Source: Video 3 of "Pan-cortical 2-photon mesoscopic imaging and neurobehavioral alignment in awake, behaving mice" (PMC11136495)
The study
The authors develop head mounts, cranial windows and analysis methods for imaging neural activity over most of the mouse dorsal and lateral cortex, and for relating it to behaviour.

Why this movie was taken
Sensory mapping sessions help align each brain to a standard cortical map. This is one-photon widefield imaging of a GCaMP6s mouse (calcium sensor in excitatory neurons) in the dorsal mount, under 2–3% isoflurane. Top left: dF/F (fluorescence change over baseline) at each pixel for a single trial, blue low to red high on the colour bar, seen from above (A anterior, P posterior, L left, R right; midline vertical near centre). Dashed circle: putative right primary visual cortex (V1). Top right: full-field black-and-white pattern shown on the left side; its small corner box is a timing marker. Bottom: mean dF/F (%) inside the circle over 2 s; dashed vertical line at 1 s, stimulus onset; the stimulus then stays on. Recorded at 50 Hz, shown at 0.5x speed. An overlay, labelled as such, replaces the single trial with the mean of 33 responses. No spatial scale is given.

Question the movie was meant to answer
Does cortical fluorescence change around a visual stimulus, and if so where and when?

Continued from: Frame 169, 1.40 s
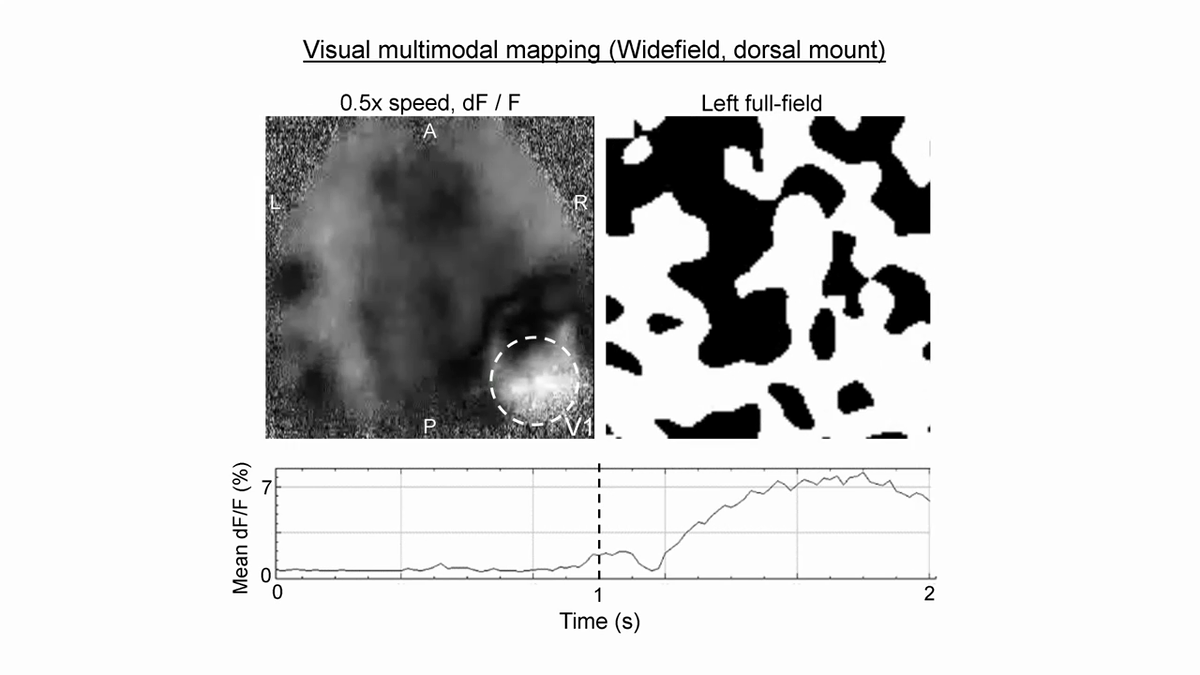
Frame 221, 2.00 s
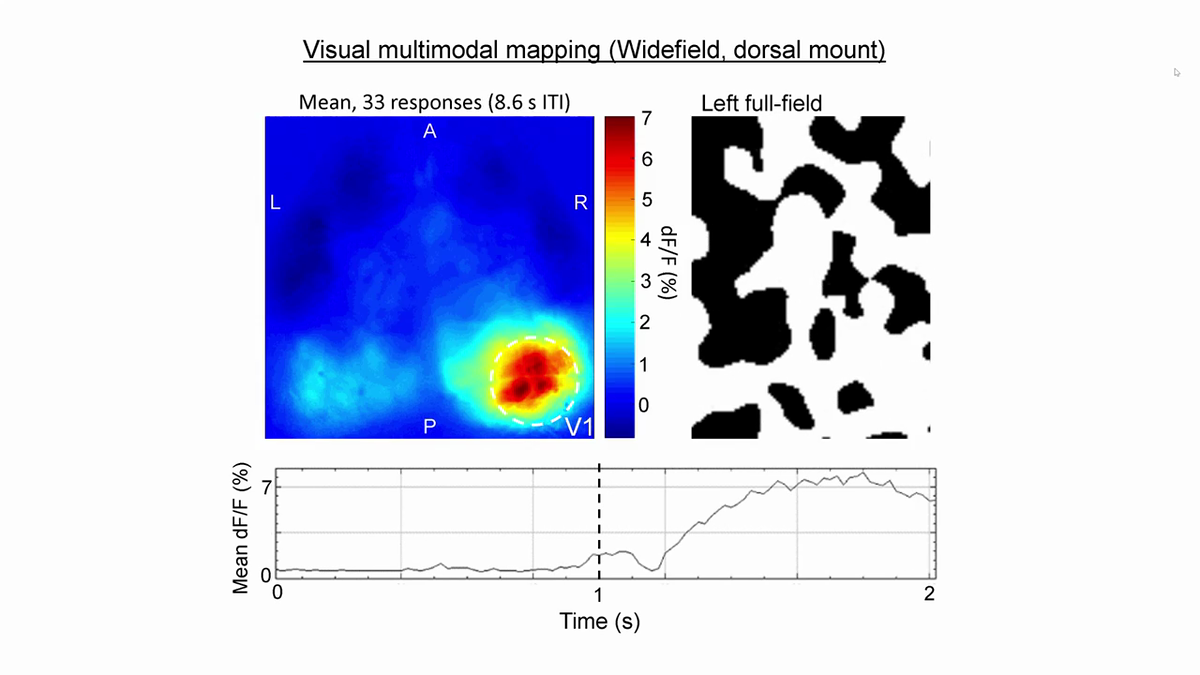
V1's response is confirmed as stimulus-locked. The cortex has not moved on in time: the single trial ended at 2.0 s, and this map is the mean of 33 responses, 8.6 s apart, which should let GCaMP6s settle between stimuli. Spontaneous fluctuations should largely cancel, yet right V1 still reaches about 6-7% dF/F. Its core is split by thin weaker lines, probably blood vessels.

This map does show sign. Activity of about 2-3% extends from V1 toward the midline. Medial visual or retrosplenial areas may join V1, but scattered light can blur a cortical source over 3-4 mm in simulations (PMC7647397), and without a spatial scale the two cannot be separated. The anterolateral zones and left lateral cortex average slightly below zero, down to about -0.6%, although the single trial showed changes of 4-5% there, as expected of background activity.

Two earlier readings change. Left posterior cortex keeps about 1-2%, so part of its activity is probably evoked, through callosal input or light reaching the right field, rather than only background. The cortex just ahead of V1 averages about 1.5% above zero, weakening surround inhibition as a consistent explanation. Without the averaging window or a mean trace, the pre-onset change and late decline remain untested.

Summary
Light patterns in the left visual field drive the retina and thalamus, and most of that input crosses to right V1. There, spiking lets calcium into excitatory neurons, and GCaMP6s reports this with a lag. Times below are on the trial clock. The single-trial map and trace appear to show the size of each change without its sign. Before the stimulus, V1 stayed near 0.7-1% dF/F, with a small bump near 0.5 s, while patches in other areas fluctuated in both hemispheres, probably spontaneously. V1 then moved about 2% from baseline just before onset at 1.0 s, probably downward, and passed through the 0.7% floor near 1.17 s. From there it climbed steeply, to 4% by about 1.28 s and 7% by about 1.54 s. It rose slowly to about 8.1% near 1.80 s, then fell to about 5.9% at 2.0 s with the stimulus still on. Activity centred on central and posterior-lateral V1, with weaker flanks. The mean of 33 responses, which does show sign, kept the right V1 focus, with weaker signal toward the midline and in left posterior cortex, while anterolateral activity averaged to about zero or below.

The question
Yes: fluorescence rises strongly in right V1 after the left-side stimulus. The movie answers "where" clearly and "when" only partly. At 0.69 s of movie time, just after onset, V1 has not yet responded. By 0.98 s it is the most active region, and at 1.21 s it is near its maximum. The mean map at 2.00 s shows that this location repeats across trials. Timing rests on one trial: V1 turns about 100 ms after onset if it began below baseline, or about 170 ms if the early change was a fading rise, and it peaks near 800 ms. The earlier time fits V1 latencies of about 55-75 ms under isoflurane (PMC3504086) plus GCaMP6s lag. No mean trace, averaging window or blank-stimulus control is shown, and blood-volume effects are not separated.

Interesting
1. V1 changes before onset and seems to dip before its main response. The apparent dip is probably a zero crossing: fall and rise have similar speeds, and a near-zero band sweeps forward across V1. I am fairly confident of this, and that the pre-onset change is not visual. A signed trace of the same trial, compared with blank trials, would test it.

2. Left posterior cortex keeps about 1-2% in the mean. This could be callosal input, uncrossed retinal input or light reaching the right field. I am fairly confident that the signal repeats, but unsure of its source. Shielding the right eye, restricting the stimulus to the far left field and silencing right V1 would separate these.

3. V1 loses over a quarter of its peak signal within 0.2 s while the pattern continues. Spiking may stop, blood may absorb light, or a downward shift shared with surrounding cortex may be added; the unsigned display cannot exclude the last. In the side-mount example of visual mapping, V1 of another mouse stays near its maximum at 2 s, so this late fall is not a fixed feature. Electrode recordings, a calcium-independent reference wavelength and signed single trials would help.

4. V1's rise carries a ripple of about 11-12 per second. The same mouse shows a similar ripple before whisker stimulation, so vision probably does not drive it. Heartbeat-linked blood volume or motion is a reasonable guess; recording the pulse would test it.

